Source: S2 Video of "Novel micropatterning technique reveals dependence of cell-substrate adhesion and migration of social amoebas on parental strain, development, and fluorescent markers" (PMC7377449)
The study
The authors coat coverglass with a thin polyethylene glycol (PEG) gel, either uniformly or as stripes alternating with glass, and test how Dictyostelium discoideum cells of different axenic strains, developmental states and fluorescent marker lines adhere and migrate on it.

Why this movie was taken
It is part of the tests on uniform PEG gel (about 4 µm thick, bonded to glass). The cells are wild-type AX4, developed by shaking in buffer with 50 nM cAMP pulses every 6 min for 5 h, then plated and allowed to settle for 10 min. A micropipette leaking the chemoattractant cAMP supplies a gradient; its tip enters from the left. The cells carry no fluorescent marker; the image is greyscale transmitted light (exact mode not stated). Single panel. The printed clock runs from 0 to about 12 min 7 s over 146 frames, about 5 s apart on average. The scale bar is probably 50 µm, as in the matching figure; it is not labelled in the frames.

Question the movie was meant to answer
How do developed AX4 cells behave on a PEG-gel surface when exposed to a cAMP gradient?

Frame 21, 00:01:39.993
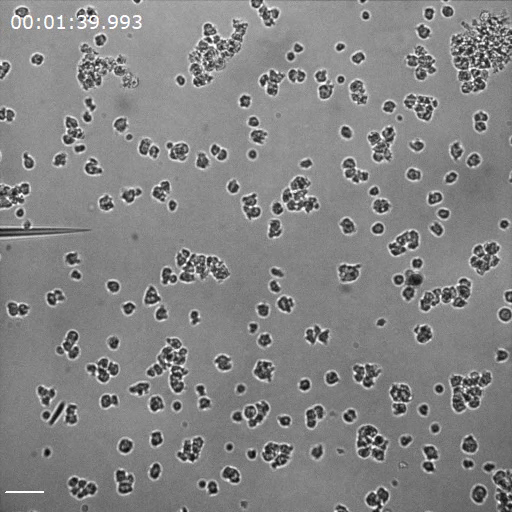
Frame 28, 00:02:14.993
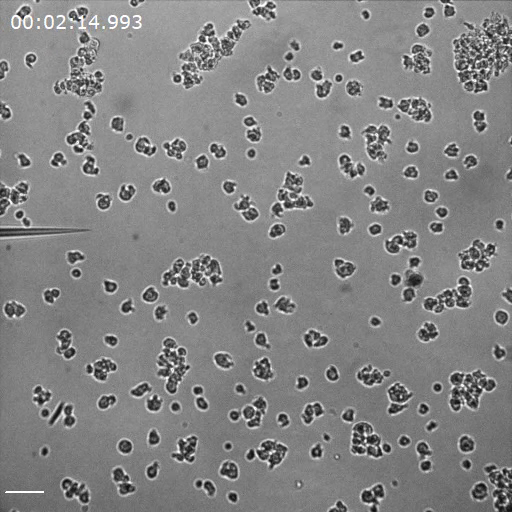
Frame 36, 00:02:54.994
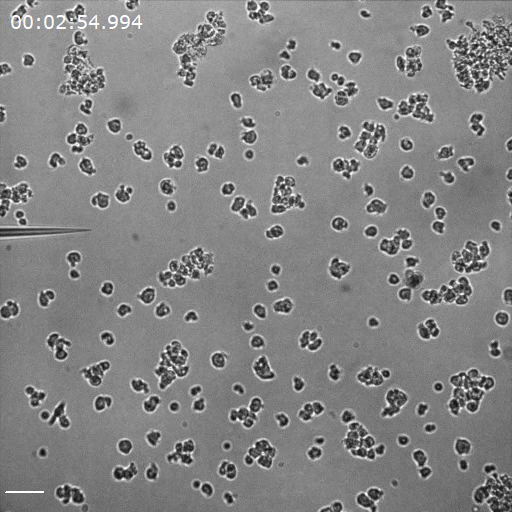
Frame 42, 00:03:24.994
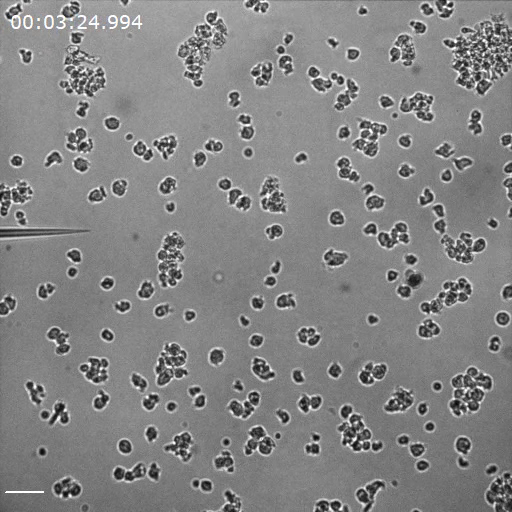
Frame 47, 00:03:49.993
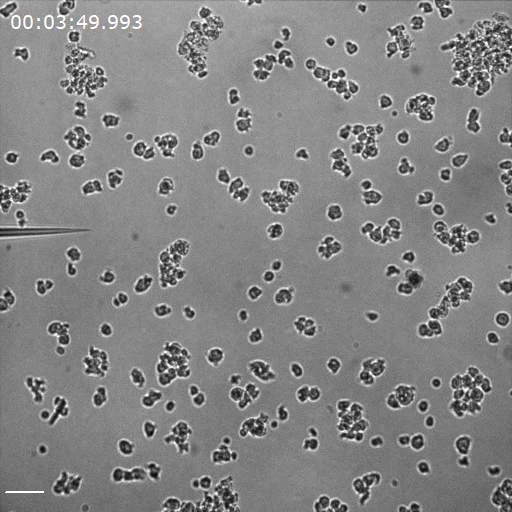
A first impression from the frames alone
Rim polarisation may come and go in minutes-long cycles, partly in step across separate aggregates. Seen: the largest aggregate is fairly smooth around 1:40-2:25, fringed with tapered cells around 5:50-7:55, smooth again by about 9:15, and spiky again by about 10:30. The lower-edge aggregate loses its upward-pointing cells by about 9:20 and regains tapered cells by about 10:30. The mid-field slender cell is also indistinct near 9:15-9:20 and visible again by 9:40. Established knowledge: starved Dictyostelium relays cAMP in pulses several minutes apart, cells cringe and then re-extend with each pulse, and these cells were entrained by 6-min pulses. Inference: aggregates may be running their own cAMP oscillation, which would compete with the steady pipette and help explain why cells do not follow it. The notes treat these episodes as isolated edge events. Caveats: barely two cycles are covered, the lower-edge aggregate was still extending at 8:30 while the largest was retracting, and stacking or focus changes can mimic smoothing.

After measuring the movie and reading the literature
Clump edges bristle and smooth, without proven rhythm
In two of three slime-mould clumps followed closely, rim cells stretched out, rounded up and stretched out again over minutes, but in this 12-minute film none of four clump regions showed a statistically supported rhythm and no link between them survived correction for the number of tests.

Developed AX4 cells on this gel sit in loose clumps that barely attach. The first reader suggested that clump rims polarise and round up in cycles, partly in step, because clumps pulse their own cAMP.

First, what is missing: no signal was imaged, relay was not blocked, and rim cells were not tracked individually. The cause is therefore untested.

The event is real in 2 of 3 named clumps. In the largest, slender cells stick out around frames 66-102, the rim is smooth at 108-118, and two or three slender cells return by 120-134. Roughness falls from 6.6 at 7.1 min to 2.0 at 9.2 min and recovers to 4.5. Rounded cells are sharply outlined, so defocus alone is unlikely. The timing needs correcting: this rim was already active from about 2.3 min, and the lower clump was smooth for only about 20 s near 9:05. The upper-left clump does not re-extend.

A rhythm is supported in 0 of 4 regions. The largest rim peaks at 4.1, 7.1 and 10.8 min, which is suggestive, but p=0.06 before correction; the others give 0.15-0.45. The test finds inserted 3.4- and 5-min cycles.

Synchrony is not established. Of 12 pair tests, two fall below 0.05 (largest/upper-left r=0.30, p=0.026; lower/rest after 6 min r=0.75, p=0.005), and neither survives correction. Tiles give p=0.29. In 116 tracks, single cells show no common cycle (p=0.91), nor do 284 AX2 tracks (p=0.58); a 5% common modulation would have been caught, 3% missed. Facts pulling the other way: upper-left, lower and remaining clumps all peak at 7.7-8.3 min, three rims are smooth near 9:00, and many cells of the largest rim rounded together.

The best account, at about 55%, is that polarised cells that cannot grip poke out and withdraw without a shared clock, on clumps that rotate, fuse and compact; the largest joins a neighbour from about 6 min. Unsynchronised cAMP pulsing in each clump remains possible at about 30%, because periods of 2-4 min are documented in late aggregates. That it would stop cells following the pipette is untested; the paper attributes non-migration to poor adhesion.

The paper does not describe rim activity: clumps 'remained largely unchanged', with one still. Collective oscillation in starved groups is well known; only the setting would be new. A decisive test is 30-60 min of filming with a cAMP reporter, with and without caffeine.

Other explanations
(1) Self-generated cAMP pulses inside clumps, out of phase with each other: about 30%. For: cells were pulsed every 6 min, relay is established, wave periods shorten from 8 to 2-3 min in late aggregation, many rim cells of the largest clump round together, largest-rim maxima at 4.1, 7.1 and 10.8 min. Against: p=0.06 before allowing for four regions, unequal amplitudes, unclear 5-6 min dip, no third cycle in the upper-left clump. Not excluded.
(2) One field-wide event, extension near 8 min and rounding near 9 min: about 8%. For: maxima at 7.7-8.3 min in three regions, single-cell mean aspect peaking near 8.3 min, three rims smooth near 9:00. Against: largest rim peaks earlier (7.1 min) and is already retracting at 8:30 when the lower is not; lower smooth for only about 20 s; only 50-62% of tiles fall at the strongest drop; tracked single cells show no dip at 9 min and round later, at 10-11 min.
(3) Focus, stacking or segmentation/merging alone: about 7%. For: areas jump on contact, 3% sharpness trend. Against: rounding and re-extension are visible in raw frames.
The further inference, that clump oscillation outcompetes the pipette, is untested; the authors attribute non-migration to poor adhesion.

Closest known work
Nearest opened: PMC3547869 (passages): small ensembles of starved cells show collective 6-12 min oscillation of cell-substrate distance and transient clustering; circularity changes are very small and noisy; it cites periodic changes in aggregate size in suspension. Same: collective periodic contact/shape change in small groups. Differs: impedance readout on gold, no pipette.
PMC6478855 (opened, passages): cAMP-FRET waves in streams and mounds, about 4 min in wild type at late stages, 8 falling to 2-3 min during aggregation, stopped by caffeine. Same: aggregates with their own cycle. Differs: direct signal, no rim-shape measure in the passages read.
Left as new: only the setting (clumps on non-adhesive gel beside a pipette), and a cycle there is not shown. PMC6345914 and PMC4938087: abstracts only. PMC7377449 (source, opened): clumps not followed over time.

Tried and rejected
Frame-difference motion per tile: falls through the movie with shared early dips, so it reports drift and settling. Tracking clumps by overlap: contaminated by merging, replaced by fixed regions. Circular-shift correlation gave p=0.00 for largest/upper-left (r=0.34) and lower/rest (r=0.63), which favours synchrony, but is too lenient for slow traces; replaced by phase randomisation. Lagged correlations reached 0.50 for upper-left/lower and 0.67 for upper-left/rest at lags of 1-1.5 min; lag was chosen by maximum and not tested. Single-cell aspect looked wavy by eye in S1 and peaked near 5.3 and 8.3 min in the main movie, but neither passed the track-shift test. Rod sharpness unusable as focus reference because the values jumped, probably from cells crossing it.

